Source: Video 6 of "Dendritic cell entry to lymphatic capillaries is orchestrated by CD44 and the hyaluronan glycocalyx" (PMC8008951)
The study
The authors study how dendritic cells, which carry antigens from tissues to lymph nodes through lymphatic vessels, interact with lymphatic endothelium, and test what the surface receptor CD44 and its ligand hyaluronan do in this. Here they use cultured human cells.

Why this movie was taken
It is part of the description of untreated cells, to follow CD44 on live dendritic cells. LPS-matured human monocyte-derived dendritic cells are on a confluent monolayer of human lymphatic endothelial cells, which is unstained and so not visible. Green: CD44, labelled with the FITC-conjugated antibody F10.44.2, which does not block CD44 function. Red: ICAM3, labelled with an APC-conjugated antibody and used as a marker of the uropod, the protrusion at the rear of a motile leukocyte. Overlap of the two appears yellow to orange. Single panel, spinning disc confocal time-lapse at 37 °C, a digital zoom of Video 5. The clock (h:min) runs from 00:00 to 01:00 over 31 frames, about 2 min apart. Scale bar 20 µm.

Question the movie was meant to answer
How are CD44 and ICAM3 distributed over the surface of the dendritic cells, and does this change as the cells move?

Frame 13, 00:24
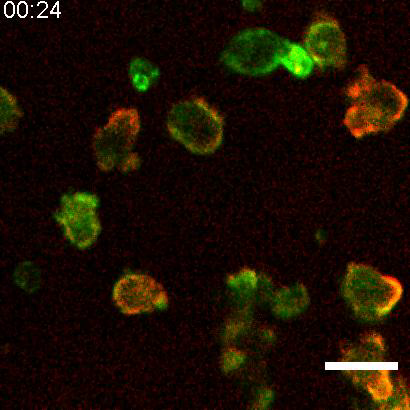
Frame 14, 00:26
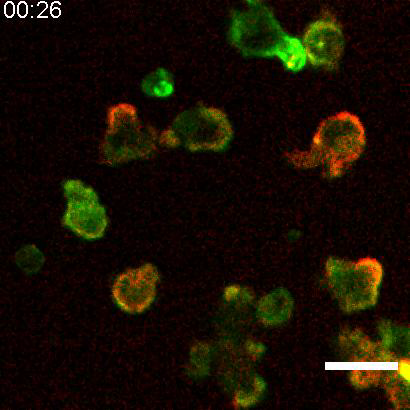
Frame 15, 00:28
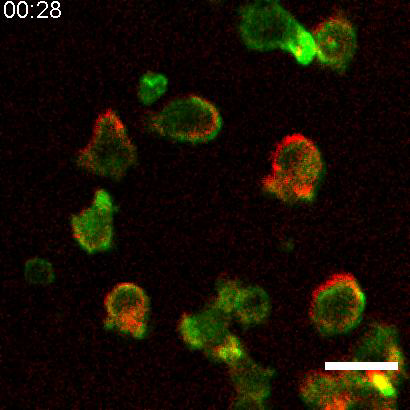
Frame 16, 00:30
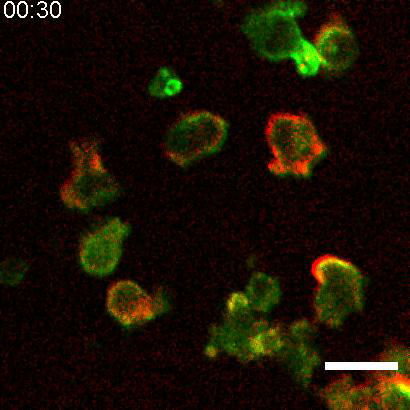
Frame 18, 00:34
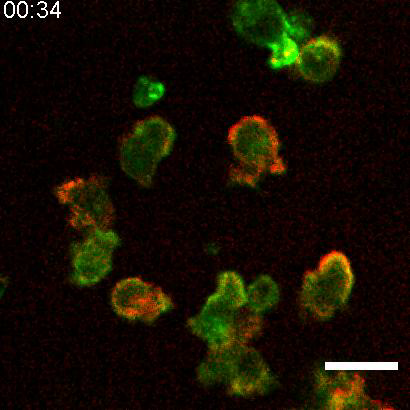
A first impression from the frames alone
One CD44+ICAM3 cap outlasts several changes of direction: trailing, leading while the cell turns, then narrowing into a rear knob. Seen: the double-positive arc trails at 00:24, is on the advancing side at about 00:30 and 00:36-00:42, narrows to a compact lobe by 00:44-00:46 and trails steadily from about 00:52 to 01:00. Known: CD44 and ICAM3 are uropod markers in other leukocytes and can be tethered to cortical actin by ERM proteins. Inference: the cap may be a long-lived cortical domain that persists while the front is re-chosen, and becomes the rear only when contraction brings it into line. This would separate 'receptor pole' from 'rear' and gives a sequence for uropod formation from a pre-existing cap. Local flow or antibody capping could also contribute.

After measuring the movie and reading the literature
A receptor cap outlasts a dendritic cell's turns
On a dendritic cell crawling over lymphatic endothelium, the patch of CD44 and ICAM3 that is taken to mark the cell's rear stayed together while swinging through about a full circle, and for 8 minutes it faced the direction of travel, although the cell was probably partly being pushed at the time.

What cannot be settled comes first. Tethering, contraction, antibody capping and tumbling are untested, and sustained cap-leading movement is no more frequent in the wide field than chance: 2 runs against 2.5. The claim kept is persistence of a receptor pole, not a cap that actively leads.

CD44 and ICAM3 collect at the uropod, and the source paper places CD44 at this trailing edge. In the target cell, after correcting a red-green displacement that changes from frame to frame, both labels form one arc in 19 of 19 frames. It goes about 370 degrees counter-clockwise in 36 minutes. It trails at first, alternates, lies ahead in 4 of 4 steps from 00:36 to 00:44, and trails in 6 of 6 steps from 00:48. The first reader's observation stands.

The leading phase is mixed. The cell went 31.8 µm left while debris went 16.0, a doublet cell 18.2 and a polarised neighbour 27.8 µm; two other neighbours stayed. Depending on the moving reference, 11 to 20 µm remain ahead, and a loosely attached cell could have been carried the whole way. In the final phase the target moved 43.5 µm against 12.7 and 0.9 µm for debris and doublet, so it was then mostly crawling.

Two further cells were inspected. One has a full knob on the leading side, swings it to the far side and loses it. Another keeps a bright knob through 408 degrees. So narrowing into a knob on becoming the rear fits 1 of 3 cells, and persistence has an end. Swings above 180 degrees without a large jump occur in 2 of 27 capped tracks, the target included.

Across Video 5 the cap direction is remembered better than the movement direction: 0.66 against 0.07 at 4 minutes, 0.48 against -0.09 at 10 minutes, also with larger displacements only. Caps neither trail nor lead on average, mean cosine 0.02 in 102 tracks. Noisy steps and passive jostling would both push these numbers the same way, and this is one recording.

Fig 3B shows one time point and Fig S5 fixed cells; I found no analysis of cap against direction. The nearest opened paper shows that neutrophil-like cells keep their rear through U-turns, and in T cells receptor patches can exist without a stable uropod. What remains is a live CD44/ICAM3 example in dendritic cells. Monovalent labels, z-stacks and flow beads would decide.

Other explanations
1. Passive transport or jostling with rotation explains all of the leading: 0.45 (overlaps with the best explanation, which concerns persistence). For: neighbours moved the same way; the second cell's knob-first phase also coincides with leftward debris motion; passive motion would also give short movement memory in Video 5. Against: 11-20 µm remain ahead with each moving reference.
2. Cap dissolves and reforms: 0.2. For: 2 min sampling, jumps of 76 and -51 degrees, weak frame 22; the second cell's knob does dissolve. Against: intermediate angles, arc in every frame; a bright knob visible in 19 of 19 frames in the third cell, though with an 81 degree jump.
3. Antibody capping contributes: 0.3. Bivalent labels applied live; Fig 3E shows F10.44.2 leaves migration distance unchanged, which does not test capping or the ICAM3 antibody.
4. Out-of-plane tumbling: 0.15; no z data.
5. Channel lag or display: explains the coloured fringes, not the registered arc; below 0.05.

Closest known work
Nearest: PMC8595366 (opened), neutrophil-like HL60: polarised cells often steer the old front through a U-turn, and a strong rear is refractory. Same: rear persists through turns. Differs: channels, Cdc42/myosin readouts, no CD44/ICAM3, no dendritic cells.
PMC2808253 (opened), T cells: uropod proteins cluster before the uropod protrudes, and ICAM-3/CD44 patches remain without a stable uropod after nocodazole. Same: receptor pole separable from a working rear. Differs: drug-treated, fixed T cells.
PMC12456409 (opened): CD44, RhoA and uropod retraction in human dendritic cells; no cap rotation in passages read.
PMC3619129, PMC5732150 (abstracts only): ERM/flotillin; CD44 capping in B cells.
Left as new: live CD44/ICAM3 pole turning through about a full circle in 2 dendritic cells, and pole direction outlasting movement direction in this field. 'Wind vane' uropods and ICAM-3 antibodies inducing uropods are recalled leads, not found by search.

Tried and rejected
Unregistered cap angles replaced after channel registration; first offset script failed. Video 5 whole-field drift is small and mixed, so local references were used. Template tracks are jittery; 'oval' follows the debris after frame 18 and 'left_red' takes over the oval cell, used only from frame 19; orange track unreliable after about frame 24. Step-by-step correlation of target with debris or doublet is low (x 0.29, 0.21): transport rests on net displacement. ICAM3 cap trailing in Video 5: none; CD44 weakly trails at the low cap threshold (-0.13 [-0.22,-0.04]) but not clearly at the higher one. The tracker does recover the target's leading and trailing runs. Of 6 Video 5 tracks turning over 180 degrees, 4 were not counted: all have a jump above 90 degrees, and one of them (t41), when viewed, is a round cell without a steady cap. Outline ruffles tend to lie opposite the cap (mean cos -0.38) but in the leading frames range from -0.67 to +0.37, so no claim is made.

